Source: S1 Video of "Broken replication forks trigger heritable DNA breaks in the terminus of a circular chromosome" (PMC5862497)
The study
The authors use genome sequencing and live microscopy to follow the terminus region of the circular E. coli chromosome, the region replicated last, in strains lacking various DNA repair and chromosome-processing proteins.

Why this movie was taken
It shows the recB mutant, which lacks part of the RecBCD complex and cannot repair DNA double-strand breaks normally. Cells carry a parS-pMT1 site at ydeV, between dif and terC in the terminus region, and make a GFP-ParB fusion from a chromosomal gene. The fusion binds parS, so each visible copy of this locus, or unseparated copies together, appears as a green focus; weaker green in the cell is presumably unbound fusion protein. The magenta is not explained; it is probably the transmitted-light image. Single panel; cells grow on an M9 glucose agarose pad at 30°C. One image every 10 min, 61 numbered frames (the printed number is the frame, not the time), about 10 h. Scale bar 2 µm. Arrows and stars are added by the authors.

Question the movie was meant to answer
How do the number and position of terminus foci behave in recB cells as they grow and divide over several generations?

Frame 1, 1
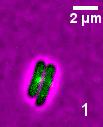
Two *E. coli* recB cells lie side by side, possibly sisters, at the start of growth on the agarose pad. Each carries a circular chromosome copied in both directions from one origin, so the two forks meet in the terminus. There, the FtsK translocase and XerCD recombinase acting at dif help finish sister separation at the division site. In wild-type cells, RecBCD processes double-strand ends and loads RecA so that an intact sister can template repair. Without RecB, an end is neither repaired this way nor degraded by RecBCD, and other nucleases can probably erode the DNA from it. The ydeV tag tests whether each daughter inherits this region: GFP-ParB gathers into a focus where parS is present and should stay dispersed if the site is lost.

Both cells are short, about 3 µm, and show no clear constriction, so neither is visibly dividing. One holds a single focus near midcell, meaning one terminus copy or two still together, as expected before terminus segregation. Its neighbour shows mainly dispersed GFP-ParB, with only a faint brightening at its edge. It may already lack ydeV, but an out-of-focus or weakly labelled locus would look similar. Its later frames and descendants should help decide.

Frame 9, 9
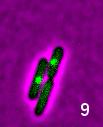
The longer cell divides its ydeV locus unequally: one daughter keeps a terminus focus and the other shows none. This corrects the suspicion that this cell already lacked the site. It forms a clear midcell focus 10 min after the start and two by 30 min (arrows), so ydeV had been replicated and its sisters had begun to separate. Only one focus is resolved by 50 min, still at midcell. As a deep constriction forms, that focus moves toward the middle of one daughter, while the other (star) keeps dispersed GFP-ParB.

One sister's terminus was probably broken and degraded around division, perhaps after being trapped at the closing septum; in other recB cells the loss follows replication, coincides with division and falls when division is blocked (PMC5638614). Re-merging of both copies into one daughter would also give one focus, so the starred cell's fate matters.

The neighbour also resolves two foci, about 0.8 µm apart, but only at 20 min; before and after, one midcell focus is seen. Its ydeV may have been replicated early with the sisters parting only briefly, but one frame is weak evidence. It lengthens by only about 14% in 80 min, against about 60% for the dividing cell, so its growth is slow, cause unknown.

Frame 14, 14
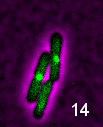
The daughter that kept ydeV goes through another terminus cycle, while its sister shows no focus and has almost stopped elongating. The ydeV-bearing daughter lengthens by nearly half in 50 min, holding the locus near midcell. Its GFP-ParB signal broadens at frame 12 and forms two close spots at 13 (arrows), so ydeV has probably been replicated again. Only one focus is resolved at 14, and the sisters are probably still close together or have overlapped again, as they did before the last division.

The starred daughter keeps only dispersed GFP-ParB; its apparent brightening at 14 coincides with a display change. Persistent absence argues against a briefly hidden locus. In other recB cells this arrest comes from degradation of hipAB, which also lies in the terminus: the short-lived HipB antitoxin disappears and stable HipA toxin blocks growth (PMC5638614). Arrest here therefore fits a broken terminus better than misplacement of an intact one, though it does not show the break.

The neighbour has now elongated by about a quarter with one midcell focus, so its earlier slowness was a delay rather than lasting growth failure.

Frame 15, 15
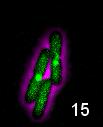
The ydeV-bearing daughter now has its terminus locus stretched across midcell: a compact GFP-ParB focus lies just on the side toward its old sister, with a fainter tail reaching across the middle into the other half. This fits two replicated copies starting to separate again, one dim or out of focus, or terminus DNA extended between the two nucleoids. In a recB cell approaching division, such DNA could be caught by the septum. The cell has lengthened by about 7% and may be narrowing slightly near the tail, but one frame cannot establish constriction or breakage.

This daughter and the starred cell have now come apart, their new poles sliding past each other, so their division is complete. The starred cell still shows no focus and no measurable elongation.

The neighbour has lengthened by close to a tenth in 10 min, supporting its recovery, and still holds one compact focus near midcell, so no sister separation is resolved there yet.

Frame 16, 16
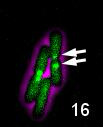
The ydeV-bearing daughter is now dividing between two terminus copies. A clear constriction has formed at midcell within 10 min, with a GFP-ParB focus on each side (arrows). This favours the earlier reading of frame 15's tail as a second, replicated copy starting to separate.

The copies are unequal. The brighter one has moved away from the constriction into the half toward the starred cell, while the faint one sits right beside the constriction in the other half. The faint copy may be out of focus, or may bind less GFP-ParB because its DNA is stretched or already being eroded. Its position would expose it to trapping by the closing septum, but breakage is not visible, and both halves still have ydeV.

The neighbour's compact focus has lengthened along the cell axis into two touching lobes, so its ydeV has probably been replicated and its sisters are beginning to part. It keeps elongating. The starred cell still shows neither focus nor growth.

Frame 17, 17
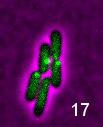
The neighbour divides successfully within this interval, and both daughters inherit ydeV. The two-lobed focus of frame 16 has resolved into one compact GFP-ParB focus per cell, and the daughters have already come apart and slipped sideways. One terminus still sits at its new pole, where the locus normally lies just after division, while its sister's is already closer to midcell. So a recB cell can separate its termini, and the loss seen in the other lineage is not inevitable.

That other lineage, the constricting cell, still holds ydeV on both sides but looks unbalanced. The half toward the starred cell keeps a bright focus, now closer to the constriction. The other half keeps only a weak spot beside the constriction, slightly fainter than 10 min ago but still above the dispersed GFP-ParB. This copy could be out of focus, stretched across the closing septum, or already being eroded from a broken end; its persistence means that loss is not yet complete. No break is visible. The starred cell still lacks both a focus and measurable growth.

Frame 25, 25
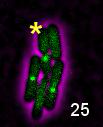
The lineage that lost ydeV at its first recorded division has now lost it again, and a second lineage has begun losing it. The weak second focus beside the constriction disappears by frame 18, as that cell finishes dividing, so a replicated copy vanished at division. The daughter that should have received it (star) never regained a focus and lengthened only by about a fifth. Its ydeV-bearing sister grew by about three-quarters, brought its terminus from the new pole to midcell, and resolved two foci at 23 (arrows), so ydeV was probably replicated again. These lie side by side across the cell, about 0.5 µm apart, and appear as one at 24, so the sisters have not yet moved apart along its length.

The neighbour's daughter with the more central terminus elongated strongly and is now dividing. Its only resolved focus sits just beside the constriction, in one half; the other half (new star) has none.

Repeated loss from the focus-keeping line fits a heritable defect. One model for recBC mutants is a broken fork leaving a tailed chromosome, whose terminus is caught and cut at the septum each generation (PMC7326373); no cut is visible here. The remaining neighbour daughter recentred its terminus and keeps growing; the first starred cell remains arrested.

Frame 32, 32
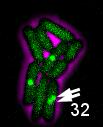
All three lineages still carrying ydeV have now completed a division, and each left only one daughter with a resolved terminus focus. The cell constricting at frame 25 finished unequally. The two other focus-bearing cells then divided by about frame 27, their last single foci ending up near the new pole of one daughter; their sisters (one starred at 29, the other within the same cluster) show only dispersed GFP-ParB. Both neighbour daughters, each with a compact focus at frame 17, have thus gone on to lose ydeV in one half. They may have inherited a shared lesion or suffered separate breaks; terminus cutting at the septum would fit either, but is not visible.

The focus-keepers bring ydeV back to midcell, and one now shows two close foci (arrows), so that copy has probably been replicated again.

Loss does not stop growth at once: both cells starred at 29 elongate, and one of them constricts at 31 and is splitting into two focus-less halves by 32. Focus-less recB cells generally do not divide (PMC5638614), so this cell may still have had enough HipB antitoxin, or an uneroded hipAB locus, to complete one division. The oldest ydeV-less cells hardly lengthen, as expected once HipA is unopposed.

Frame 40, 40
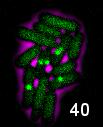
The recB focus-keeping cells divide again, and this time one passes ydeV to both daughters. By frame 35 all three have divided. The central one leaves a GFP-ParB focus in each daughter (single arrows), while the other two each leave one ydeV-bearing daughter and one without a focus (stars). One cell that had shown two foci at 32 resolved only one by 33; at 34 a weak second spot appears in the half about to be starred, beside the new division site, and it is gone by 35. This repeats the fading second copy of the earlier unequal division, so a replicated terminus is lost as the cells separate.

The two unequal outcomes support a heritable defect, but the equal division shows that a line with earlier loss can escape it for a generation, as in about 17% of recB cases (PMC5638614). The lesion may have been resolved or passed to one daughter, or the breaks may have been independent.

Both daughters of the equal division are growing: one holds two separate foci and the other a broadened one. In the other two keepers the focus moves from the new pole toward midcell. One keeper's focus was unresolved at 35 but reappeared at 36, so loss needs several frames to confirm. The focus-less cell that was splitting has separated into two focus-less daughters, and no starred cell regains a focus.

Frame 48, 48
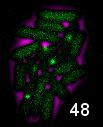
The recB colony now separates into lines that keep ydeV and lines that lose it. Both daughters of the earlier equal division appear to pass the locus to each of their own daughters. Their paired GFP-ParB foci move apart, one pair after drawing close again at 41-43, leaving four well-separated foci by 48. Two successive equal generations suggest that this branch carries an intact terminus, its lesion resolved or not inherited.

The other two keepers fail. One briefly shows two weak foci about 0.7 µm apart at 41 (arrows), then by 43 divides into one daughter with a focus and one without (star), repeating its lineage's unequal pattern. The other's single focus weakens from 41 but is still clear at 43; it disappears at 44, as the cell divides, and neither daughter (stars) regains one through 48. Loss in both daughters is typical of broken chromosome dimers in dif or xer mutants, but there division is delayed by more than an hour (PMC5638614). This cell divided about 90 min after its birth, much like the other keepers, so the remaining copy was more probably broken and eroded as well. Either way, ydeV inheritance ends in this line. Many foci dim at 45, probably from defocus, but return in the other keepers.

The oldest ydeV-less cells remain whole but hardly lengthen.

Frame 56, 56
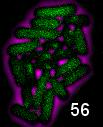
The branch that had escaped terminus loss keeps passing ydeV on, supporting an intact terminus. In the cell at the colony's upper edge, the GFP-ParB focus splits, and by frame 53 a focus lies in each of two separating daughters. A central cell also resolves two foci at 53 that stay apart. Its neighbour probably does the same by 56, though crowding blurs the cell boundaries. Another focus doubles at 52-53 but appears single again at 55, so its inheritance is unsettled. The central foci dim toward the end, perhaps from defocus in the crowded colony, so loss cannot be inferred there.

The keeper with repeated unequal division apparently repeats it around 51-53: one daughter has a focus near the new pole, while the outward daughter has none. By 56 even that focus is barely distinct.

The oldest ydeV-less cells stay whole but barely lengthen. Their dispersed GFP-ParB looks brighter, perhaps because synthesis continues with little dilution by growth, although display or focus changes could contribute.

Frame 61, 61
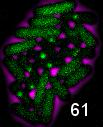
The branch that escaped terminus loss still carries ydeV at 10 h. Several central GFP-ParB foci that were faint at 56 are compact again by 60-61, so their earlier dimming was mostly defocus rather than DNA loss. On the left flank, the locus whose inheritance was unsettled resolves into two foci again at 58, and these move apart from about 0.6 to 1.4 µm by 61, so its ydeV has probably been replicated and its sisters are separating. Below them, the focus of the keeper that repeatedly divides unequally, barely distinct at 56, becomes compact again at 58 and persists to 61. This line has therefore not lost its last copy, and its own weak spell was probably also defocus. Crowding prevents firm assignment of each focus to a cell.

At the upper edge, the focus of the outermost cell sharpens again and now lies farther from its new pole, so this daughter probably kept ydeV and is recentring it; its inner sister's focus is not resolved after 57, which defocus could explain.

The oldest ydeV-less cells regain no focus and hardly lengthen, yet stay whole and keep strong dispersed GFP-ParB, several times brighter than in the focus-bearing cells beside them. This movie therefore shows two fates in recB descendants: recurrent, apparently heritable ydeV loss that leaves arrested cells, and stable inheritance with continued growth. Breakage at the septum remains an inference.

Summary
*E. coli* copies its circular chromosome from one origin, and the terminus is replicated and separated last, just before division. Here GFP-ParB foci mark ydeV in the terminus of recB cells, which cannot process double-strand ends through RecBCD. One founder resolved two foci by 30 min, but by 80 min it was dividing into one daughter with a focus and one without. The focus-keeper repeated this pattern at about 150-170 min. The other founder, after briefly showing two foci at 20 min, first passed ydeV to both daughters (160 min), then both lost it in one half by about 240-280 min. At 340 min one keeper divided equally, and its branch kept the locus for further generations, while another line lost its last focus as it divided at about 430 min. Keepers usually carried the focus from the new pole back to midcell. Cells without ydeV grew variably: some elongated and one divided once (frames 31-33), but the oldest lengthened by only about a tenth from 80 to 600 min and stayed whole. In other recB cells this arrest comes from loss of the terminus hipAB locus, which frees the HipA toxin (PMC5638614). Septal cutting followed by DNA degradation could explain the losses, but neither is visible.

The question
The movie answers this partly. Focus-bearing recB cells usually hold one focus near midcell, sometimes resolve two, and then often divide into one daughter with a focus, typically near the new pole, and one without (frames 9, 16-18, 25-29, 35, 43). Twice a weak second focus beside the division site disappears as the cell divides (16-18, 34-35), so a replicated copy is lost at division. Loss recurs among descendants of focus-keepers, and no cell judged to have lost its focus is seen to regain it. Inheritance can also be equal (17, 35, 48, 53). The pattern is clear in early frames, but crowding and defocus blur it after about 50. One field without wild-type cells cannot give frequencies; elsewhere 32% of recB and 0.6% of wild-type cells lacked this focus (PMC5638614). Missing foci alone do not distinguish DNA degradation from missegregation.

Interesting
1. Loss runs in families, yet one branch escapes. A broken fork that persists as a tailed chromosome, cut at each division, could be inherited (PMC7326373) and sometimes resolved, or breaks may be independent. The pedigree is small, so confidence is moderate. Test many pedigrees against a random-loss model, and sequence terminus coverage in isolated lines.

2. Two foci often become one before division (frames 3-4, 4-6, 13-14, 23-24, 32-33). Sister termini may separate, then be drawn together again, perhaps by FtsK or persistent linkage; overlap or defocus is possible. Unequal loss continues without FtsK translocation (PMC5638614), so any role of FtsK in rejoining may be separate from the loss. Confidence is low to moderate. Image z-stacks every minute with a septum marker, in recB and recB ftsK mutants lacking translocase activity.

3. Arrested cells without ydeV stay whole and end with dispersed GFP-ParB several times brighter than in focus-bearing cells of the same frame; at 160 min the two were similar. Protein may accumulate without dilution by growth, although HipA is expected to slow translation, or less may be bound to parS. The difference is fairly secure; its cause is uncertain. Measure fluorescence at fixed display settings alongside an unrelated stable reporter and a DNA stain, with and without hipA.

